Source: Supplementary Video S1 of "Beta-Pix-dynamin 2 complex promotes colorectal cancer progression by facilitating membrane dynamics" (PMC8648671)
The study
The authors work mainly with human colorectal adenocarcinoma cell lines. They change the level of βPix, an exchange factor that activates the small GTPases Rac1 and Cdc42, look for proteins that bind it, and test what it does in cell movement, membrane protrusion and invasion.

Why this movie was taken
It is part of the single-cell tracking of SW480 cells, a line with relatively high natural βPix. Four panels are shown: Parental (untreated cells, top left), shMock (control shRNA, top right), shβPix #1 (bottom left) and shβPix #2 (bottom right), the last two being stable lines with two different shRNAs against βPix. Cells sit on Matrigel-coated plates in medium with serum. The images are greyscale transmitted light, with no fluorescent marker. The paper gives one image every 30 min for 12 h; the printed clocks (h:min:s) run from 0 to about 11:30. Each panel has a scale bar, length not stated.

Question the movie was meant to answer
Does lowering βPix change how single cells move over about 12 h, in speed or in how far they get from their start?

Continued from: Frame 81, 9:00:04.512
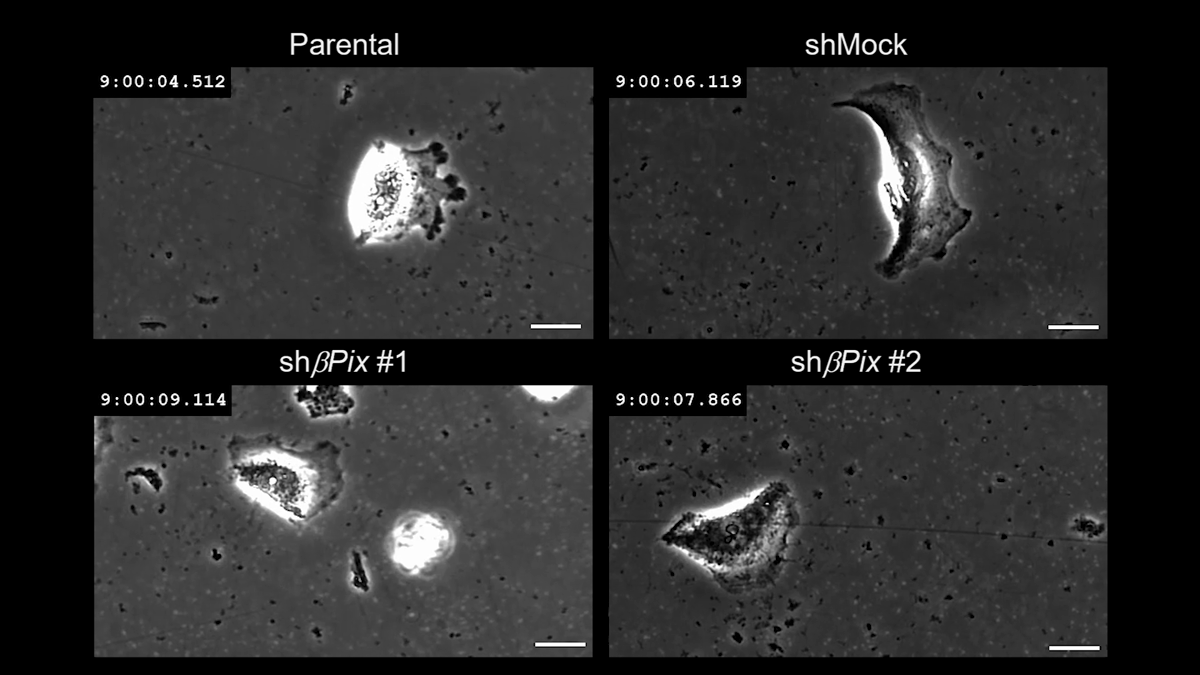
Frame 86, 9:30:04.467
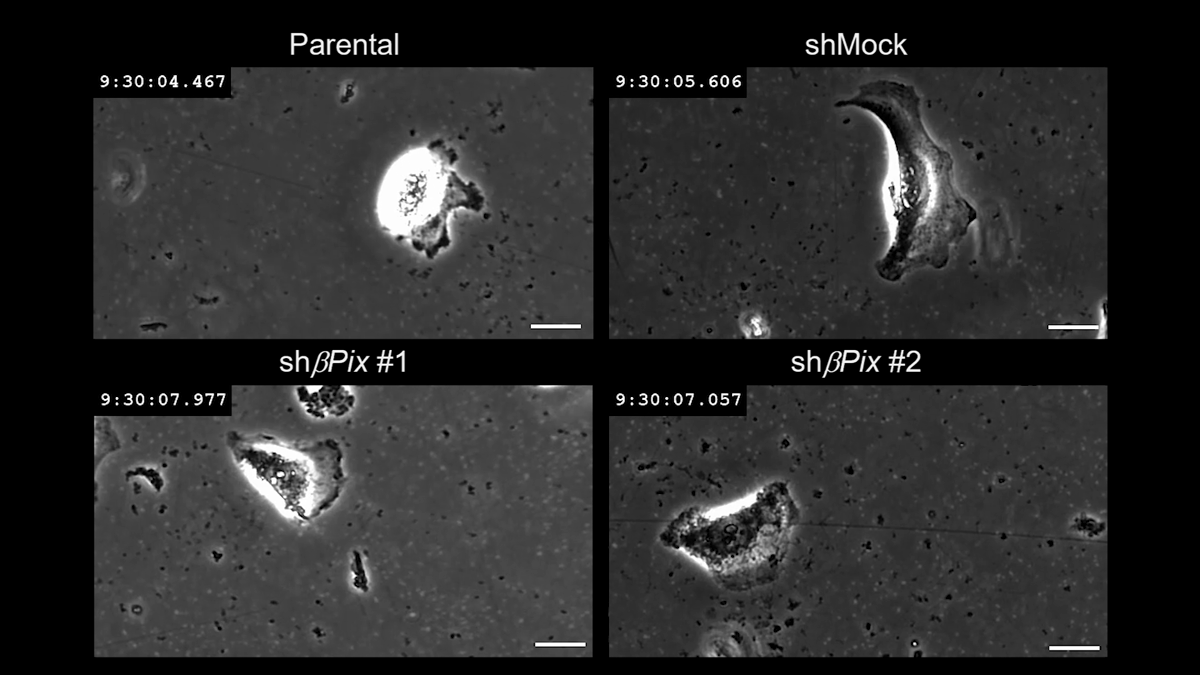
The parental cell now advances mainly by rear contraction: its rear moves farther than its front as the corners are absorbed and the body rounds into a thick, bright-edged oval. Meanwhile the lamella splits into two ruffled lobes around a deep cleft. Probably actomyosin pulls the body toward two gripped sites while the membrane between them retracts, leaving the lobes to compete over direction.

shMock fills in its lamella between the leading point and lower end, and its mid-rear edge creeps forward, but both ends hold.

shβPix #1 withdraws much of its upper-flank lamella, leaving a concave edge between a trailing corner and a surviving side lamella. Its rear edge draws in at the same time and its body steps forward by about a fifth of a scale bar, as far as shMock's. The front has therefore narrowed to one side without stalling the cell. Its round neighbour has gone, so it was probably unattached.

shβPix #2 blunts its narrow end with small lobes, yet its nucleus stays put. The parental cell still travels more than twice as far as any other, so slow progress alone does not separate the knockdowns from shMock.

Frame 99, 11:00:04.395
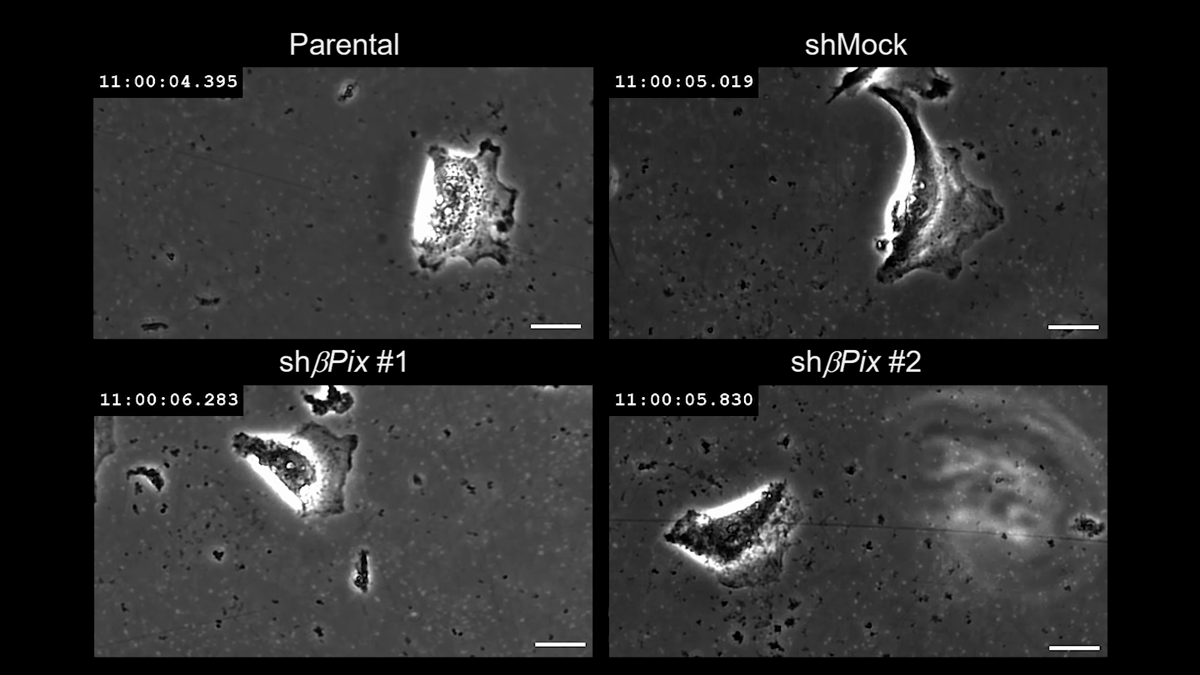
The parental cell settles the competition between its two lobes by rebuilding one front. In the first half hour lamella fills the cleft; a shallower notch at 10:30 is filled by 11:00, and front and rear advance together in each step. The thick oval flattens until granules show across it, its rear straightens, and concave edges form between dark tips, probably membrane held taut between gripped sites. Respreading goes with slower travel: after a large step to 10:00, the body gains only about a fifth of a scale bar per half hour, less than half its pace since 8:30, so protrusion and rear release are matched again but at a lower rate.

shMock pushes its lamella forward each half hour while its lower end holds, so its upper arm loses its own lamella and is stretched into a thin tail that bows forward under tension. An incoming cell obscures that tail's tip, so its release cannot be judged.

shβPix #1 regrows its side lamella, mainly from 10:00 to 10:30, with its trailing corner fixed and its body creeping after it. The side front that survived therefore persists. shβPix #2 only sharpens its narrow end; both ends and nucleus hardly move. Protrusion without matching rear release fits both knockdown cells, but also partly shMock.

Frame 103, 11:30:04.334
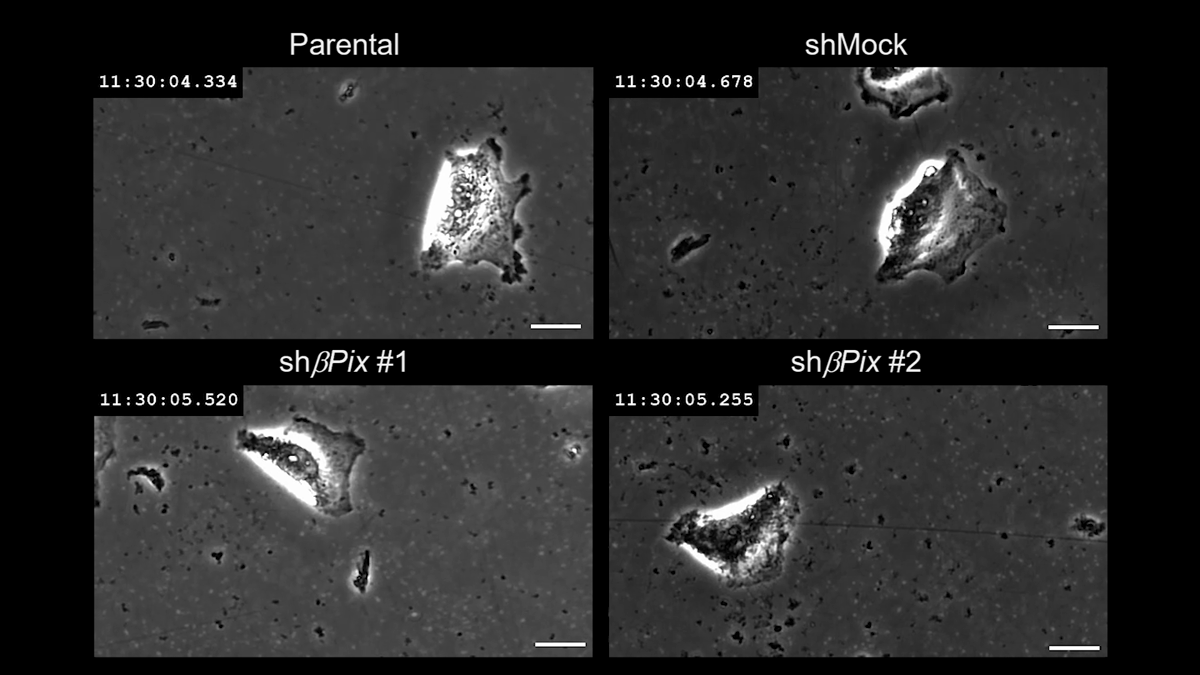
The shMock cell ends by releasing its long upper tail, which shortens almost completely into the body. The rear edge turns from deeply concave to bulging backward and the nucleus shifts about a third of a scale bar toward the lower end, while the lower tip and leading point stay nearly fixed. Release of tension in the tail would produce this, though one image per half hour cannot tell a quick recoil from a slower retraction. Either way the shortening mostly reshapes the cell rather than carrying its front forward. The neighbour now lies clearly separate; whether earlier contact helped hold or free the tail cannot be told.

The parental cell advances front and rear together, its upper rear corner outpacing the lower while a ruffle extends at the lower front, again turning through uneven release.

shβPix #1 shifts its lamella and trailing corner the same way by a smaller step, so it can still couple front to rear. shβPix #2 holds its narrow end and barely moves, its lower lamella drawing in slightly. Across the film the parental cell moved most consistently and #2 least, but shMock's stalls and one cell per condition leave βPix's role to the pooled tracks.

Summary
These SW480 cells crawl by pushing out a lamella, gripping the Matrigel, pulling the body forward and freeing the rear; net travel depends on keeping these steps matched. The parental cell did this best. It travelled broadside behind one main front, fastest from 8:30 to 10:00, and after that front split at 9:30 it rebuilt a single one by 11:00, though at less than half that pace. The shMock cell advanced in cycles: its rear stretched into a tail, then shortened (by 2:00, 6:30 and 11:30), probably as actomyosin tension overcame adhesion. The shβPix #1 cell kept pace until about 3:00, then slowed, reshaping and rebuilding fronts while its body crept along the same course. The shβPix #2 cell kept remodelling its lamella but stayed almost in place: its body swung toward the flank lamella and slipped back, and after one end withdrew by 6:30 its nucleus slid toward the opposite, pointed end. Both knockdown cells therefore still protruded but converted less protrusion into travel. Contractile force and adhesion were not measured, so their roles remain inferred.

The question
Partly. By 11:30 the nuclei lie about 6 scale-bar lengths (parental), 3.5 (shMock), 2.5 (#1) and 0.5 (#2) from their 0:00 positions, after allowing for stage drift of up to about 0.1–0.2 of a scale bar. Both knockdown cells thus ended nearer their start, in the direction expected if βPix supports migration. Most of the gap opened after 3:00, when #1 still matched the controls. It mainly reflects smaller body steps: #1 held nearly the same heading before and after, so turning explains little. Half-hour sampling can miss back-and-forth movement, so true path speed is uncertain. The controls differ from each other more than shMock differs from #1, and each condition has one cell. Pooled tracks must decide.

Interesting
Protrusion and travel separate in #2: its lamella changes shape from 0:00 to 11:30 while the nucleus ends only about half a scale bar away. Slow adhesion turnover or weak traction could explain this; in CHO-K1 cells, βPix mutants gave large, stable adhesions and slow migration (PMC6686007). The observation is firm, but a link to βPix here is tentative. Paxillin imaging, traction force microscopy and rescue with shRNA-resistant βPix, wild-type or lacking exchange activity, would test it.

The shMock cell repeatedly draws out a tail and shortens it, yet the last shortening (11:00–11:30) hardly moves the front. Rear adhesion may set this cell's rhythm. I am fairly confident of the cycles, less that stored tension drives them. Faster imaging with myosin inhibition or laser cutting of the tail would test it, with shMock clones checked for unusually strong adhesion.

The parental cell is usually wider than it is long (about equal around 8:00–9:00), rather like a fish keratocyte, and its split front (9:30) reunites without loss of direction, only of speed. A stable contractile rear may hold polarity while front lobes compete. This is a guess from one cell; Rac1 and RhoA biosensors, with local photoactivation of Rac1 in one lobe, could test it.

